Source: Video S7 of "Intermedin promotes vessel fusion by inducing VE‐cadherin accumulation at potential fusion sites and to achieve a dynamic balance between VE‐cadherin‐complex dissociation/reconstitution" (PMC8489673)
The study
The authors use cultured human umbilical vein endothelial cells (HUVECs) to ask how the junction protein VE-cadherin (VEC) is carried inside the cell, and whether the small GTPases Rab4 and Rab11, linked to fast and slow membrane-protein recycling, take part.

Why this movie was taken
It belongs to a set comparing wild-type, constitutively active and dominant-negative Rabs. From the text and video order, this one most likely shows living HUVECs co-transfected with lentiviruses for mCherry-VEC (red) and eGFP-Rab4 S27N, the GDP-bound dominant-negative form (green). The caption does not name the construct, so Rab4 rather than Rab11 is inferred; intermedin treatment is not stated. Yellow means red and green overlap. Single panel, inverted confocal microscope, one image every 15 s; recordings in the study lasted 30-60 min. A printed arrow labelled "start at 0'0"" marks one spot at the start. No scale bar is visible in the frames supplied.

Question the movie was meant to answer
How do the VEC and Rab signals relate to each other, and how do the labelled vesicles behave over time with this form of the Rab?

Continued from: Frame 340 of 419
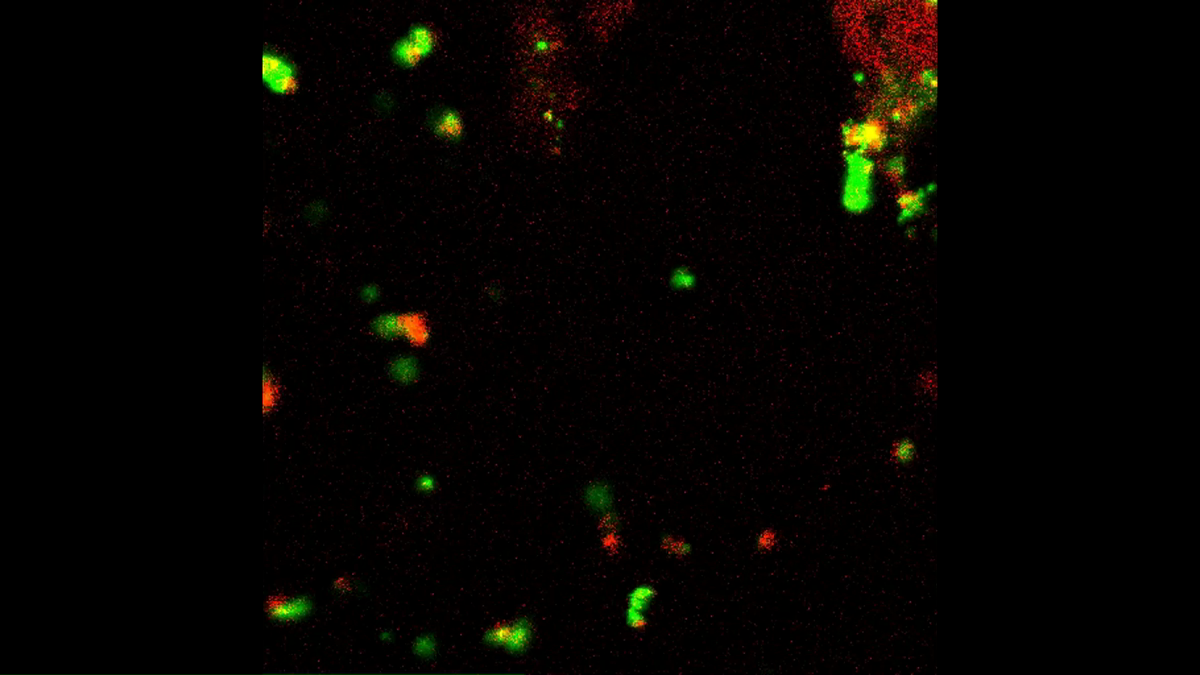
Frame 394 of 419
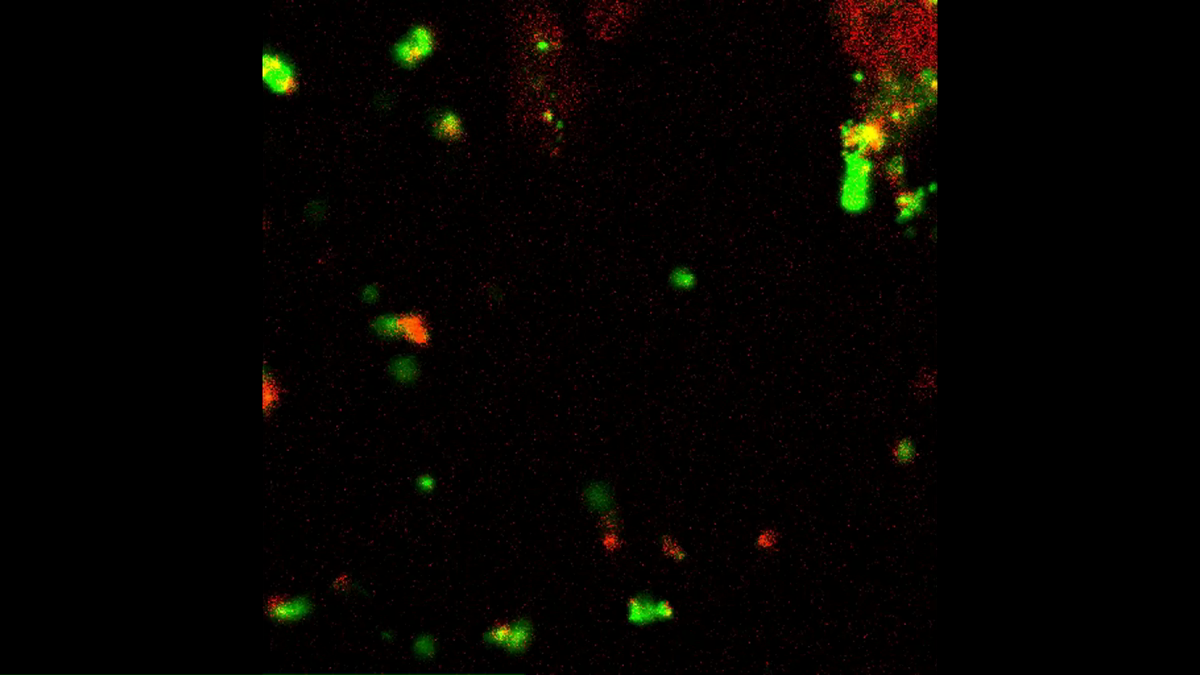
The flexible Rab cluster near the bottom swings back to the near-horizontal pose it held through the early part of the movie, and settles there. Early in the interval it passes from upright through a diagonal to nearly horizontal, its main VEC-rich end leading from the bottom to the side. It then holds that orientation through several images, close to its original place, while the small VEC-rich body beside it still wobbles, so the pause is local. Returning to the same pose suggests a lasting tether with a preferred resting position, perhaps on a membrane or cytoskeletal element, more than a new attachment elsewhere, although chance remains possible. Its waist reappears, but the lobes stay joined and VEC keeps its place, again favouring bending or rotation over fission.

The small VEC-rich body turns steeper with its Rab still at one end, and the solitary Rab body jiggles in place. The tiny VEC speck seen last time is gone by the next sampled image, so it gives no evidence of a released carrier. The large VEC–Rab pairs neither merge nor part. Association thus persists without visible delivery, but only a wild-type comparison could tie this to GDP-locked Rab.

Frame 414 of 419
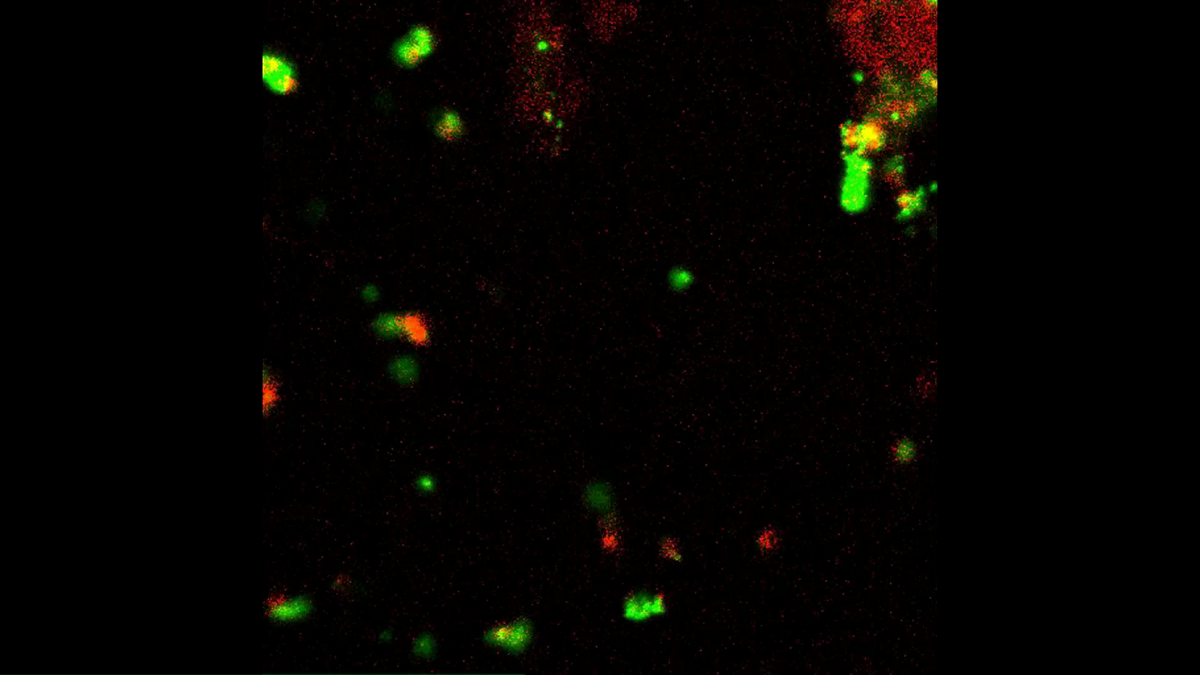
The Rab cluster near the bottom remains tethered but not locked in place. It holds its near-horizontal pose for the first few images, then drifts by much less than its own length and tilts, carrying its VEC-rich end upward. The lobes draw together without parting, and a weaker VEC patch at the opposite end fades, probably as it turns out of view. A loose tether, rather than a firm hold, fits best.

The small VEC-rich body beside it shifts slightly with Rab still at one end, and an isolated Rab body rounds up in place. Larger VEC–Rab pairs neither merge nor separate.

Near the movie's end, VEC and Rab still share structures that turn and jiggle, with no visible fission, sustained run or delivery. Impaired recycling is one possible cause, but inert aggregates would look similar. An endosome or membrane marker would be needed to tell those apart, and wild-type and active Rab to tie the behaviour to the mutant.

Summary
Endothelial cells tune adhesion by internalising VE-cadherin (VEC) and recycling or degrading it. In other cells, active Rab4 supports fast recycling from early endosomes, and S27N should interfere.

Here VEC and the presumed Rab4 S27N share some bodies, sit side by side in others, and occur mainly alone in the rest. No running clock is shown, but the file holds 61 separate images, each repeated over several frames; at 15 s each they span about 15 min. Frames 1–19 are the opening image. From frame 20 the marked VEC–Rab body wanders with mostly unrelated steps, passing a very faint Rab body (frames 67–74). VEC and Rab fade and return together (frames 107–134), probably through movement in depth. By frame 147 it has caught on a second, brighter stationary Rab body, and it remains there to frame 414, pivoting until about frame 294 and compact afterwards, without clear fusion. A Rab cluster near the bottom lies nearly horizontal until about frame 140, swings widely (147–360), then returns to nearly its old pose, keeping a VEC-rich end. Most large pairs barely move. No sustained run, confirmed fission or delivery is visible.

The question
The movie answers this partly. VEC and Rab overlap or adjoin in several bodies (frames 1, 20), and the marked body's signals move together (frames 20–180), so association can persist in a moving structure. Other bodies are mostly VEC or mostly Rab, so association is incomplete. Most bodies are anchored or turn in place; the few mobile ones wander like freely diffusing particles. One apparent capture is seen (frame 147 on).

The movie cannot show that the mutant causes this. It has no wild-type or active Rab comparison, cell outlines or endosome marker, and the construct is inferred. Sampling at 15 s could miss brief transport. Inert aggregates or debris remain possible.

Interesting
1. The marked body's mean squared displacement grows in proportion to time for about a minute (frames 1–147), with almost no memory of direction, and it then stops abruptly on contact. A Rab body also stops abruptly around frame 107. The marked and solitary bodies drift in opposite directions over frames 1–67, which argues against a shared flow. Diffusion followed by sticking is likeliest. Confidence is fairly high for the random steps, lower for whether the bodies are inside cells. Faster 3D tracking with a membrane dye, with and without nocodazole, would separate transport from floating debris.

2. The whole field shifts slightly in one direction over the movie, and the VEC–Rab bodies beside the large VEC-rich area shift two to three times as far, steadily. That cell region may be moving and carrying attached bodies. Confidence is moderate, and labelled actin and cell outlines would test it.

3. Both VEC and Rab fade gradually in many stationary bodies, often by a third to a half, with VEC generally fading more where Rab is bright. The brightest bodies seem stable partly because their display is saturated. Bleaching is likeliest, with slow focal drift possible; loss or degradation of VEC is not needed. Confidence in the fading is high, moderate in its cause. Fixed-cell bleaching controls, z-stacks and lysosomal inhibitors would discriminate.

